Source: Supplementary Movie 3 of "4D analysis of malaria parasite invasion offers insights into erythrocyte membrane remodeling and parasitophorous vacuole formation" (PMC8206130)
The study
The authors use lattice light-sheet microscopy to film live Plasmodium falciparum (3D7) merozoites meeting and invading human erythrocytes in 3D over time, and ask where the membrane of the vacuole around the parasite comes from.

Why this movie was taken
It accompanies the measurements of host cell geometry during invasion. No inhibitor is described for this experiment. Cyan is the parasite (Mitotracker Green); magenta is the erythrocyte membrane (PKH26). After a title card, the microscope image is on the left. On the right are two graphs against time in seconds: erythrocyte surface area (µm², top) and reduced volume (bottom), meaning cell volume divided by that of a sphere with the same surface area. Both come from computer segmentation of the membrane. The time axes run to 140 s in the last frame; the frame interval and scale for this movie are not stated, and it is unsure whether more than one recording is shown.

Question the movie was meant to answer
How do the surface area and shape of a host erythrocyte behave over time around parasite contact and entry?

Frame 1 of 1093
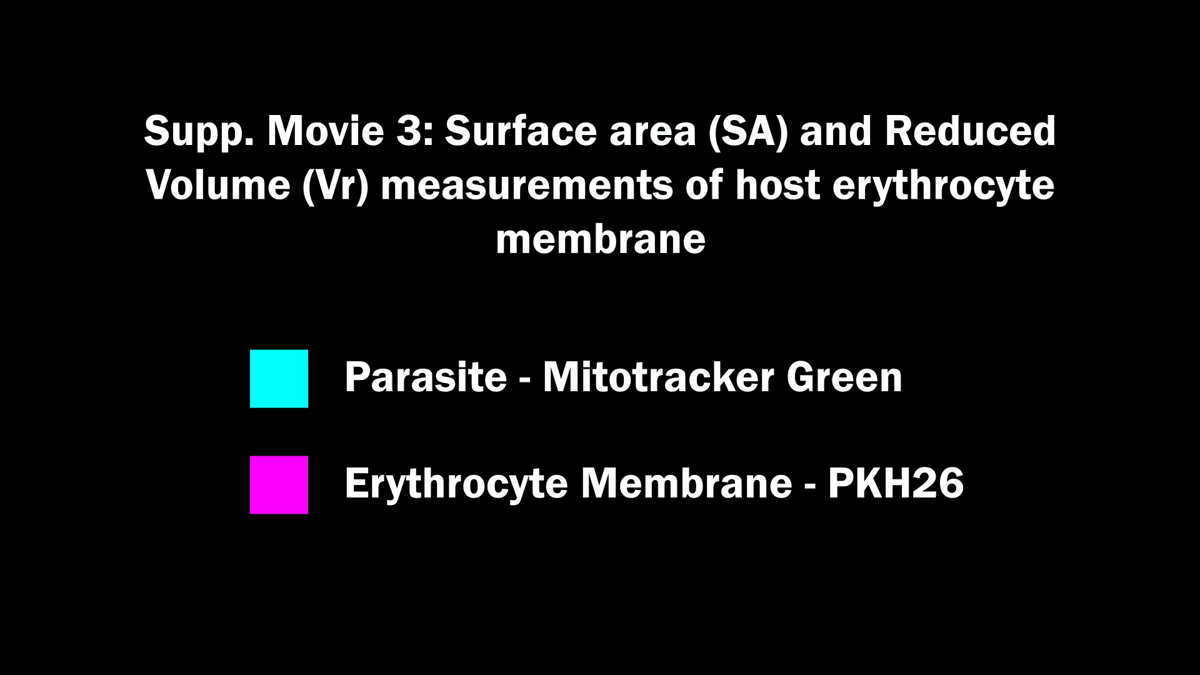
A Plasmodium falciparum merozoite, a parasite about 1–2 µm long, has to get inside a human erythrocyte that cannot engulf it, because a mature red cell lacks endocytic machinery. From other work, the merozoite attaches, often deforms the host, reorients its apical end and secretes rhoptry and microneme proteins. RON2 inserted in the host membrane binds AMA1 on the parasite to form a moving junction, and the actomyosin motor drives the parasite through it within tens of seconds, enclosed in a parasitophorous vacuole.

The erythrocyte is a lipid bilayer tethered to a spectrin network, with excess area for its volume, so it bends easily but barely stretches. If the vacuole is built from host membrane, the outer surface should lose area as the vacuole seals off; if parasite lipids supply it, area should hold. PKH26, sitting in the host bilayer, lets that area be segmented, while Mitotracker Green locates the parasite. Reduced volume reports shape: 1 is a sphere, and a normal discocyte is around 0.6. Less area at constant volume would raise it.

No cell is visible yet; this title card only names the labels and measurements, so contact, deformation and entry cannot be judged.

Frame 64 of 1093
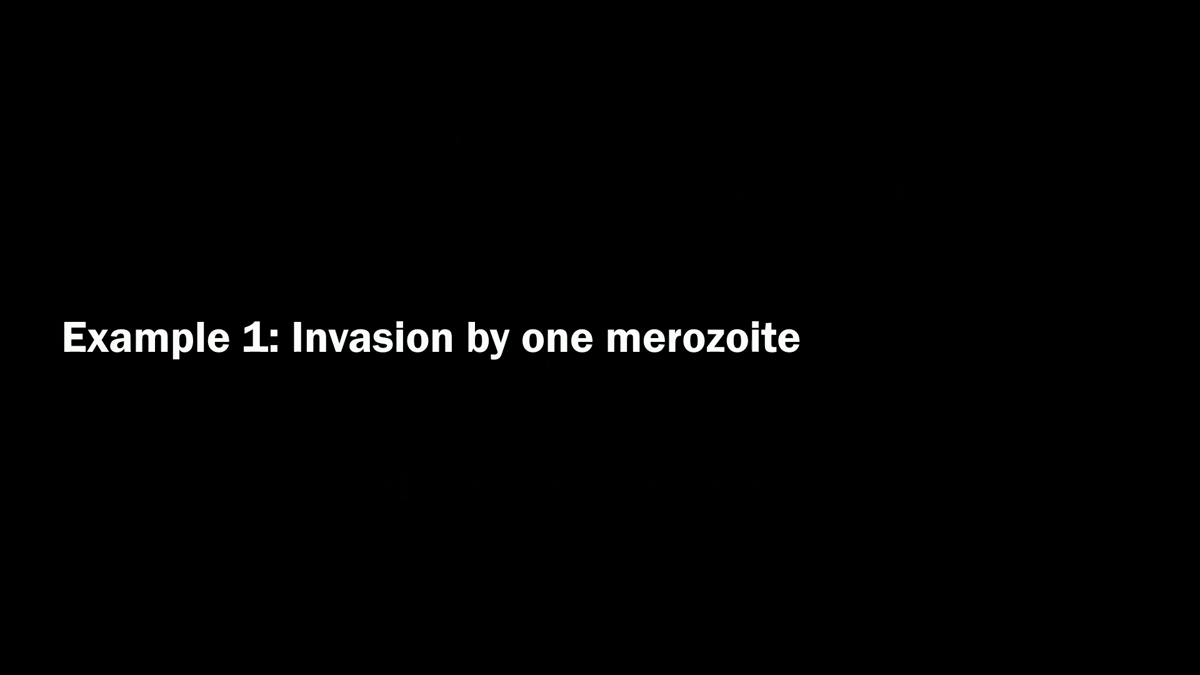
No erythrocyte or merozoite has appeared yet, but a second title card says the first recording is an erythrocyte invaded by a single merozoite, and calling it "Example 1" implies at least one more recording will follow.

One parasite per host makes the area budget simple. A merozoite treated as a sphere 1.5 µm across needs about 7 µm² of membrane to wrap it, and 3 to 13 µm² over a 1–2 µm range, against roughly 130–140 µm² for a typical human red cell. If the vacuole came wholly from host bilayer, the outer surface should therefore fall by only some 2–10%, probably around 5%, as the vacuole pinches off. A loss that small could be hidden by segmentation noise or by brief host deformation, so a lasting step that coincides with entry would be more convincing than any single dip. A host taking in more than one merozoite should lose proportionally more.

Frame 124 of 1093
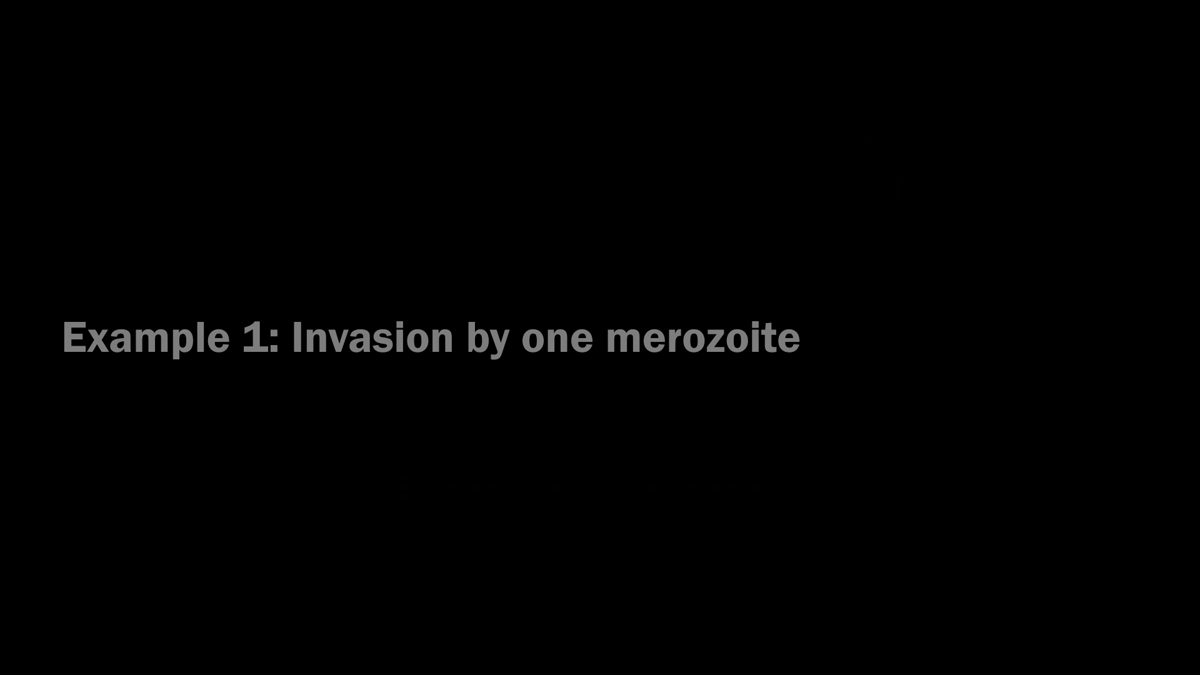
The erythrocyte and merozoite are still not in view: the card announcing invasion by one merozoite is only fading out, so this interval adds no evidence about contact, deformation or entry.

One earlier point needs tightening: reduced volume depends only on the host's area and volume, so it constrains the shapes a red cell can adopt rather than reporting shape directly. A merozoite that merely bends or wraps the membrane should leave both traces nearly flat, because spectrin shears easily while the bilayer, from other work, ruptures after only a few percent of area stretch. Brief swings during deformation would therefore more likely reflect segmentation error than true membrane gain or loss. Lasting area loss with a rise in reduced volume would fit membrane leaving the surface, provided cell volume holds, whereas water or ion loss would lower reduced volume without changing area.

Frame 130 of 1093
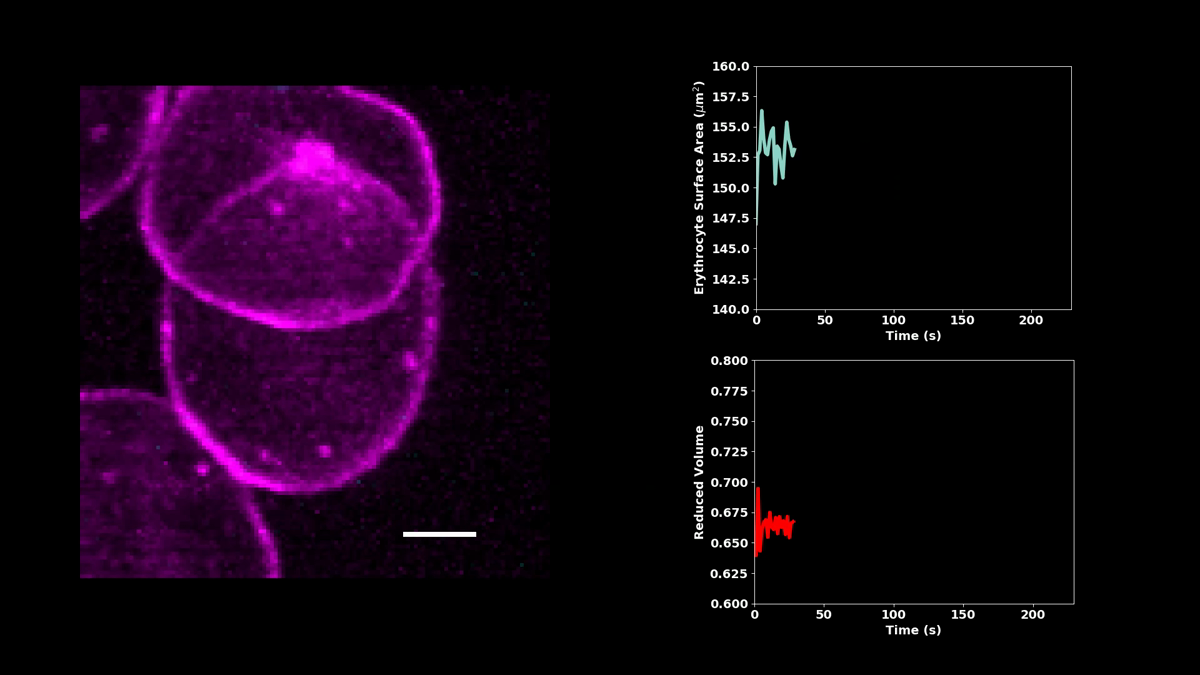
The host erythrocyte appears to be in a resting baseline, with no merozoite clearly engaged: several red cells lie overlapped, their PKH26-labelled membranes smoothly curved, and no distinct Mitotracker Green body is visible. The bright PKH26 patch on one membrane could be folded or face-on bilayer, or a dye aggregate, so it is not evidence of parasite attachment.

Over the first 28 s or so, after an unstable start, area hovers near 153 µm² and reduced volume near 0.665, without a sustained trend. Together these imply about 118 fL, above a typical 90 fL, so the cell may be large or the segmentation may include membrane blur. Reduced volume well below 1 means it retains spare membrane for bending and wrapping.

Area swings of up to about 6 µm² within seconds are too fast and reversible for real bilayer turnover and are probably measurement noise. They rival the 7 µm² estimated for one vacuole, so only a lasting shift in the average would be informative.

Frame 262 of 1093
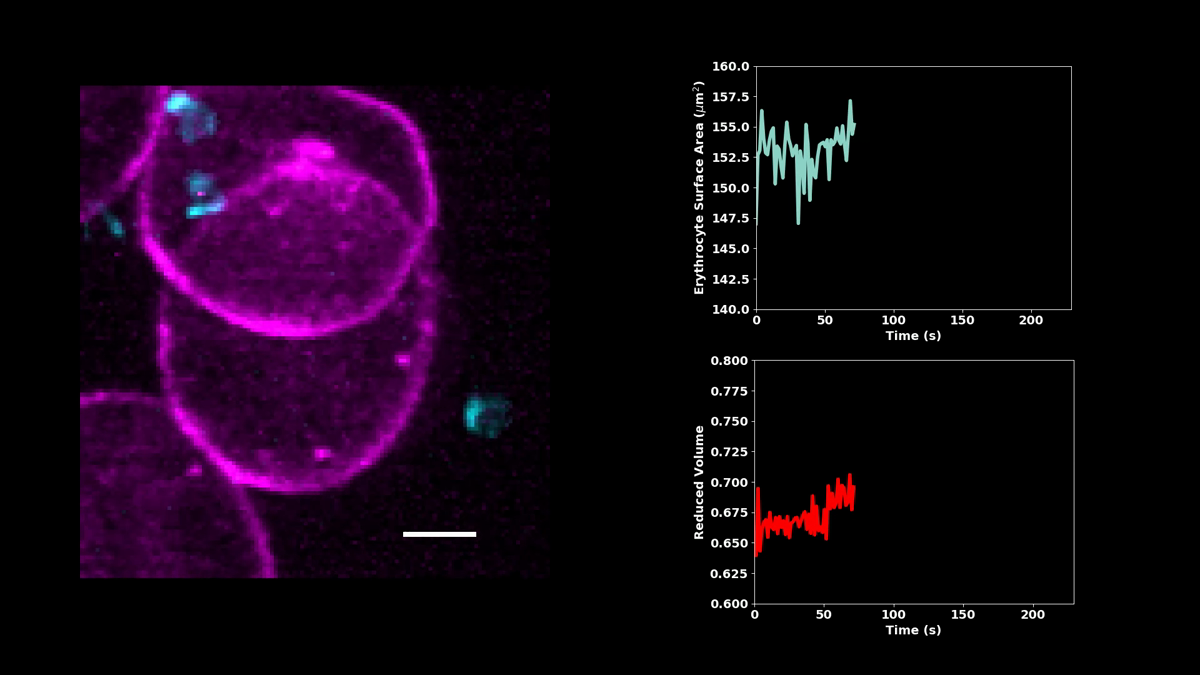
Merozoites have now reached the erythrocytes, probably released by a schizont rupturing nearby, since several Mitotracker Green bodies appear within about 30 s. Some come and go at the cell margins, as expected of parasites that drift or bind weakly. One lingers near the junction of two red cells from about 42 s, and two more later lie over the overlapped membranes, where at least one remains. That persistence suggests attachment, but lying over a cell does not show entry, and no PKH26 pocket or clear indentation surrounds any parasite.

The measured host has not lost surface: area fluctuates, then settles around 154–155 µm² by 71 s. Reduced volume climbs from about 0.665 to 0.69 after roughly 50 s, a drift sustained beyond its earlier noise. Because area does not fall, vacuole sealing cannot explain it; the numbers imply about 6% more volume. Slight swelling is possible, but altered segmentation as cells shift or parasites press on them is probably likelier.

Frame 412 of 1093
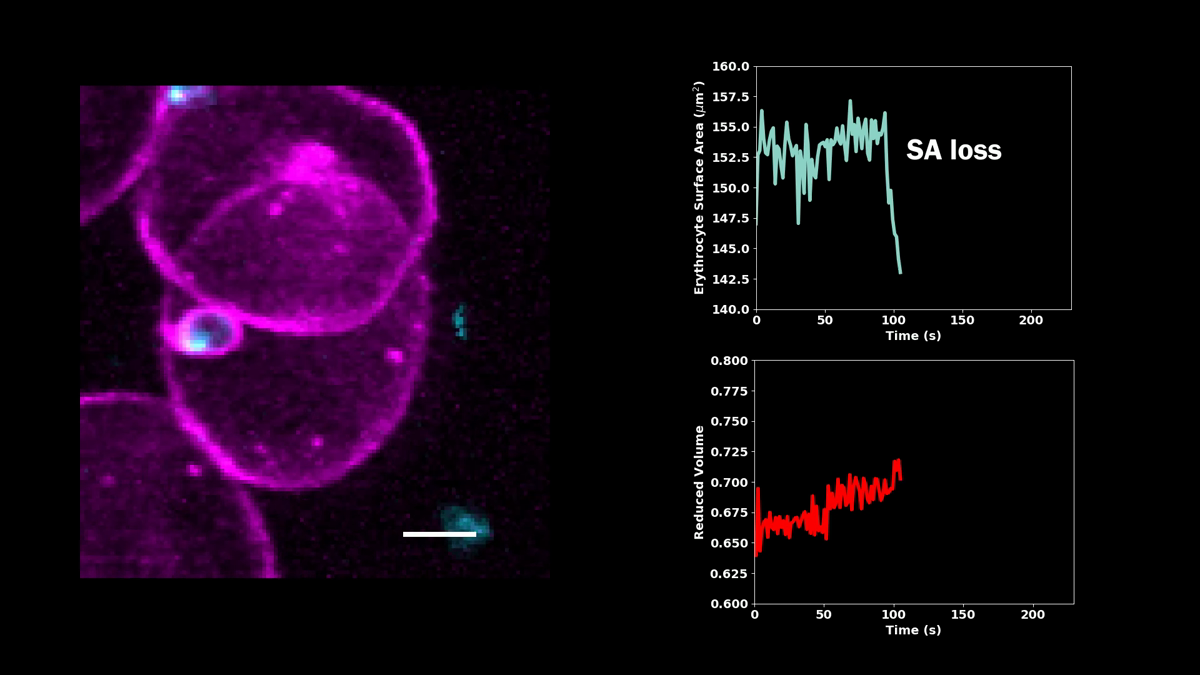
The lower erythrocyte is being invaded by one merozoite, which reaches its margin beside the overlying red cell at about 88 s and first deforms it. Near 91 s the parasite lies in a broad PKH26 cup that interrupts the smooth margin. By 92–93 s most of it is outside again, so this was indentation or partial wrapping, not entry. Area holds near 154–155 µm² meanwhile, as expected when membrane bends without being lost.

Entry starts at about 94 s: a narrow PKH26 pocket bulges in while the strongest Mitotracker Green signal stays outside, fitting apical-first entry with the mitochondrion behind. PKH26 surrounds the parasite by about 100 s and the vacuole is marked sealed near 104 s, close to the 10–11 s mean internalisation reported elsewhere (PMC4344246).

Area falls with the pocket, from 155 to 143 µm² by 105 s, so membrane leaves the measured surface before sealing. PKH26 lining supports host bilayer as a major source. The 12 µm² would wrap a sphere about 2 µm across, the upper end of my estimate.

Reduced volume reaches only 0.70–0.72 where constant volume predicts about 0.78, so segmented volume also falls about 10%, more than the vacuole alone likely explains.

Parasites over the overlap have gone, but the one at the upper red cells' junction stays.

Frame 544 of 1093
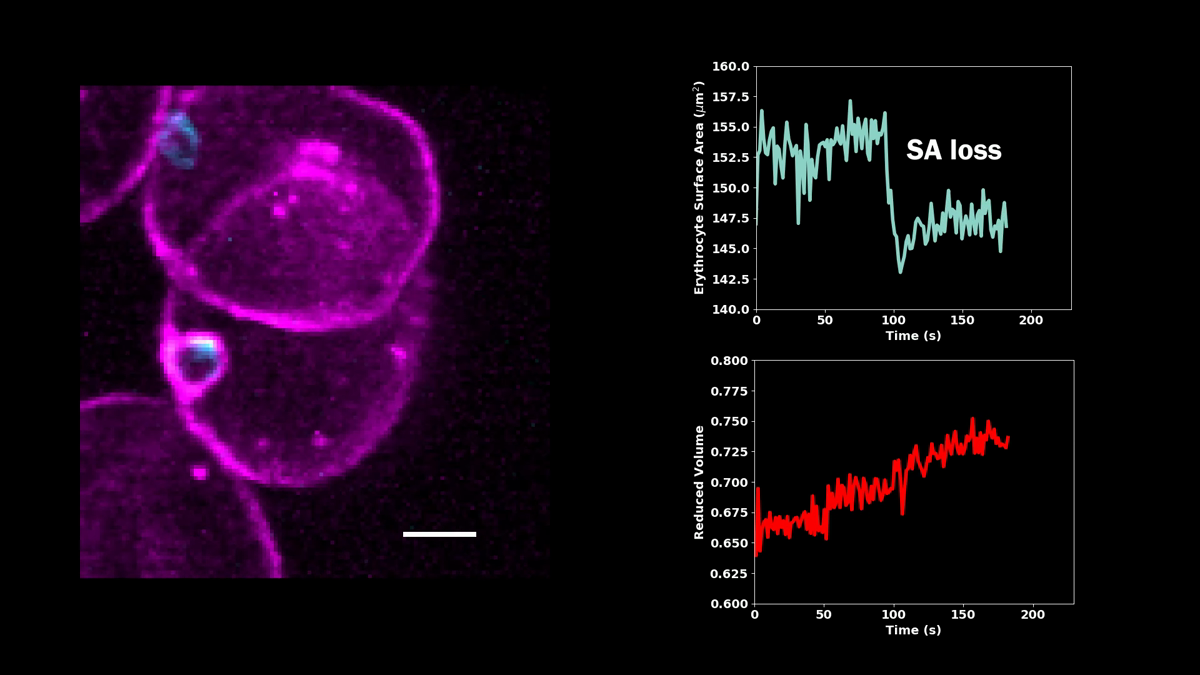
The parasite now sits inside its host in a vacuole that persists, and the erythrocyte keeps a lasting area deficit. Within about 20 s of the marked sealing, the PKH26 ring changes from oval to round, probably as the merozoite relaxes after squeezing through the junction. It stays beside the host margin, while the brightest Mitotracker Green signal shifts around it, swinging from the margin side over the top of the vacuole between about 167 and 181 s. The parasite or its mitochondrion therefore reorients. The PKH26 bridge below it from about 178 s could be close contact as easily as a neck.

Area rebounds from 143 to about 147 µm² by 120 s, then holds. The net loss of about 7 µm², or 5%, is close to wrapping one 1.5 µm merozoite, supporting host bilayer as the main vacuole source. The ring itself is roughly 1.3 µm across if the scale bar is 2 µm, or about 5 µm² of membrane, though one plane may miss its widest part. The deeper minimum was probably transient deformation or segmentation error.

Reduced volume dips briefly, then climbs to about 0.735–0.74, giving 123–124 fL, near the pre-entry volume, so the fall in segmented volume during entry was temporary. The host shows no obvious spiculation.

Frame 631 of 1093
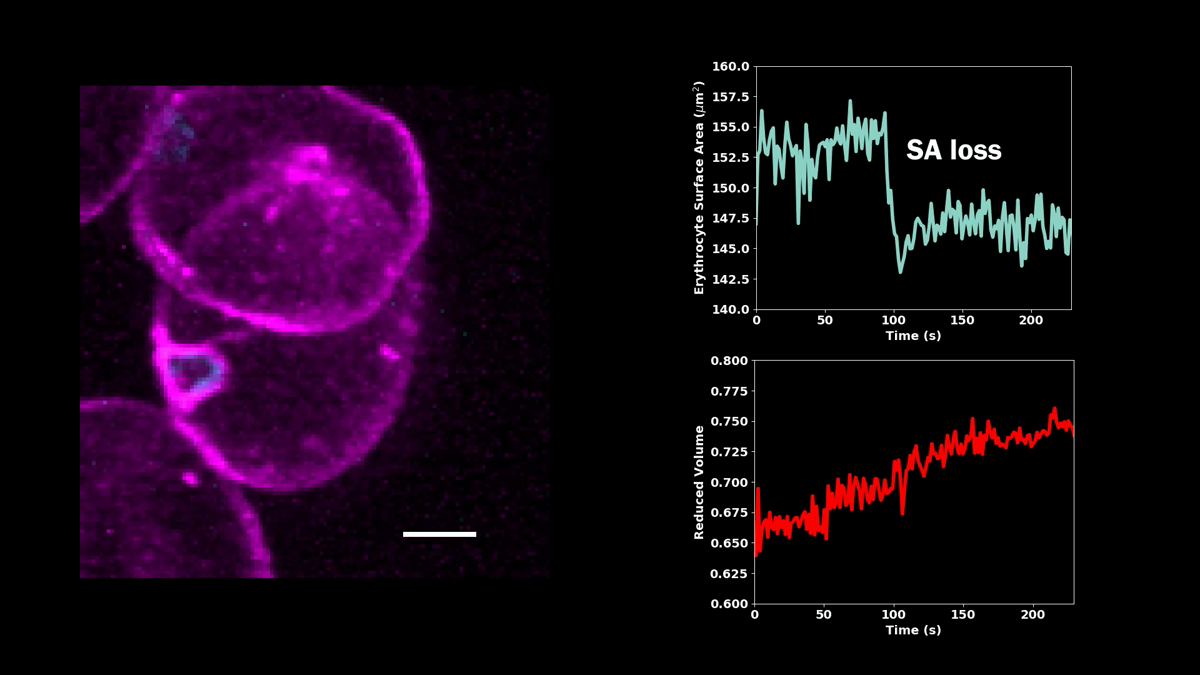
The invaded erythrocyte has settled into a new steady state: the vacuole persists and the lost surface is not replaced through about 230 s. Area fluctuates around 146–147 µm², so the deficit of roughly 5% has outlasted the marked sealing by about two minutes. That is too long for a passing dent, and it fits host bilayer being permanently moved into the vacuole, since a mature red cell cannot add new membrane. Reduced volume creeps from about 0.735 to 0.745, implying a nearly constant 123–125 fL. Only the rise after entry belongs to the area loss, because the earlier climb to 0.69 preceded it.

The vacuole stays against the host margin, its PKH26 outline changing from round to more angular, while the Mitotracker Green signal reaches the side facing the host interior by about 190 s and then dims. The parasite is probably still moving or changing shape. The dimming is more likely bleaching than a parasite response, because the merozoite at the junction of the two upper red cells, which shows no PKH26 ring and has stayed there since about 42 s, fades too. A thin PKH26 strand running from the vacuole toward the overlying cell is probably a host membrane fold. No spiculation is evident.

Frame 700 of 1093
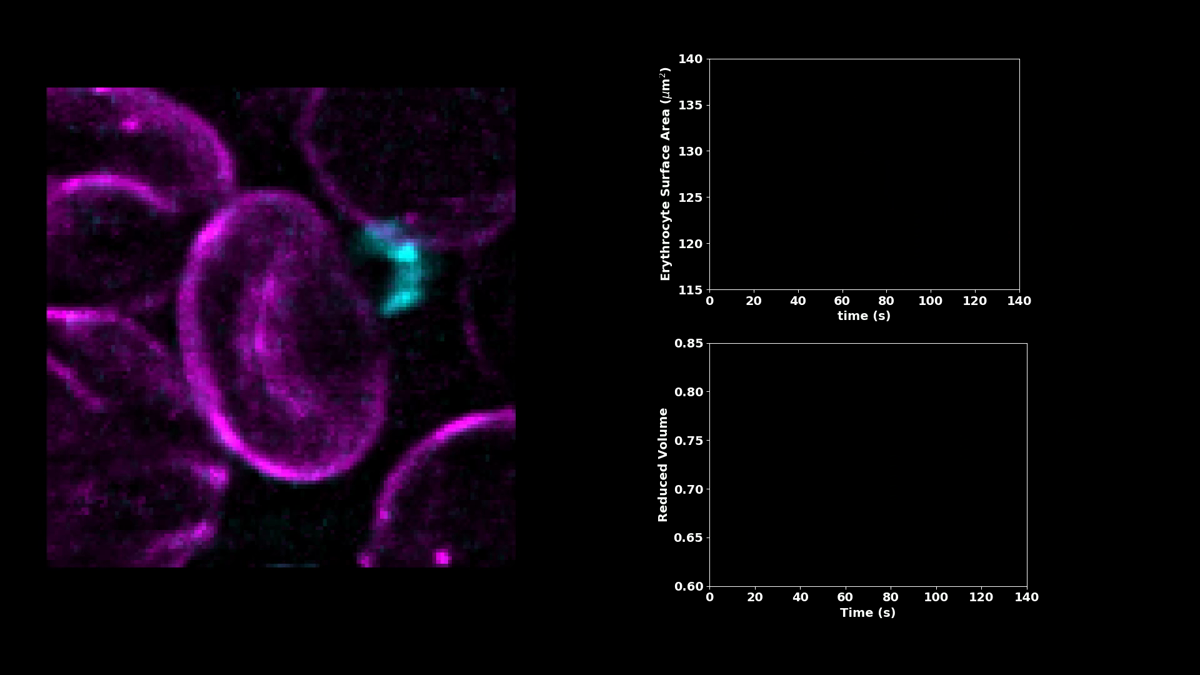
A second, separate encounter begins here, with a different group of erythrocytes, and a card announces it as invasion by two merozoites, so it is a fresh test rather than a continuation of the first host. The central red cell, probably the one measured, looks uninvaded: its PKH26 outline is smooth, and the curved PKH26 band inside it is probably its biconcave dimple seen obliquely, not a vacuole, since it surrounds no parasite.

Strong Mitotracker Green signal already lies in the gap between this cell and a neighbour. Its lobed, crescent form, about 2–3 µm long if the red cell is of normal size, could be two adjacent merozoites or one seen in several parts. It may touch both cells, so whether these are the parasites that will enter is unclear. The host membrane is faint beside it, which could mean slight indentation or a tilted surface; no PKH26 pocket is visible.

Both traces are empty. One vacuole should cost roughly 7 µm² of host surface, and two about 14 µm².

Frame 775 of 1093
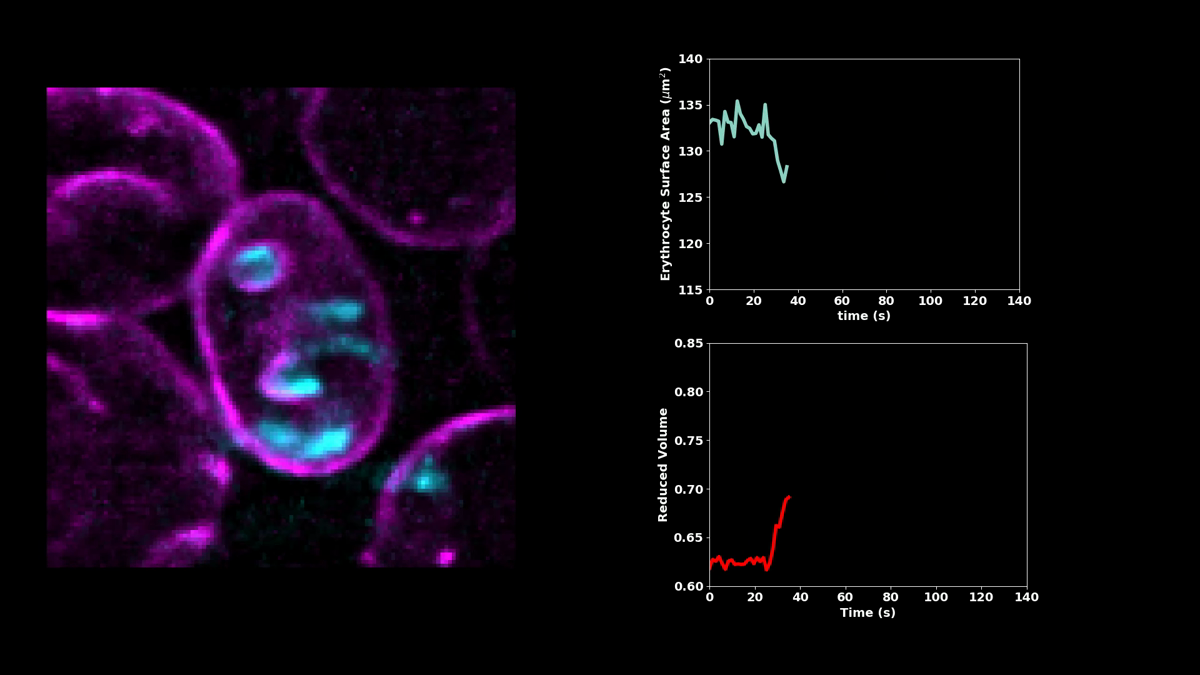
This erythrocyte is now being invaded by two merozoites at once, through its dimpled face. Several parasites cross or settle over it in the first 20 s, and the PKH26 dimple band kinks beside two of them, while area holds near 133 µm². By 23–24 s both are engaged. One, near the end of the cell, has a small faint PKH26 ring beside it. The other has bright PKH26 gathered at one end with Mitotracker Green at the other, fitting apical-first contact or early entry. The first then sinks into an open cup that closes to a ring by about 33 s, while the second still lies in a V-shaped pocket at 35 s. The remaining parasites lack PKH26 linings and may only lie on the surface.

Area drops to about 127–128 µm² from roughly 26 s, after these first signs. That 5–6 µm² is less than two complete vacuoles need, as expected with one pocket still open. Reduced volume jumps from 0.625 to 0.69, above the 0.67 predicted at constant volume. Implied volume therefore rises from about 90 to 93–94 fL; two enclosed parasites could add roughly 3.5 fL, though segmentation error could too. The dimple band fades as this happens, consistent with the host becoming fuller.

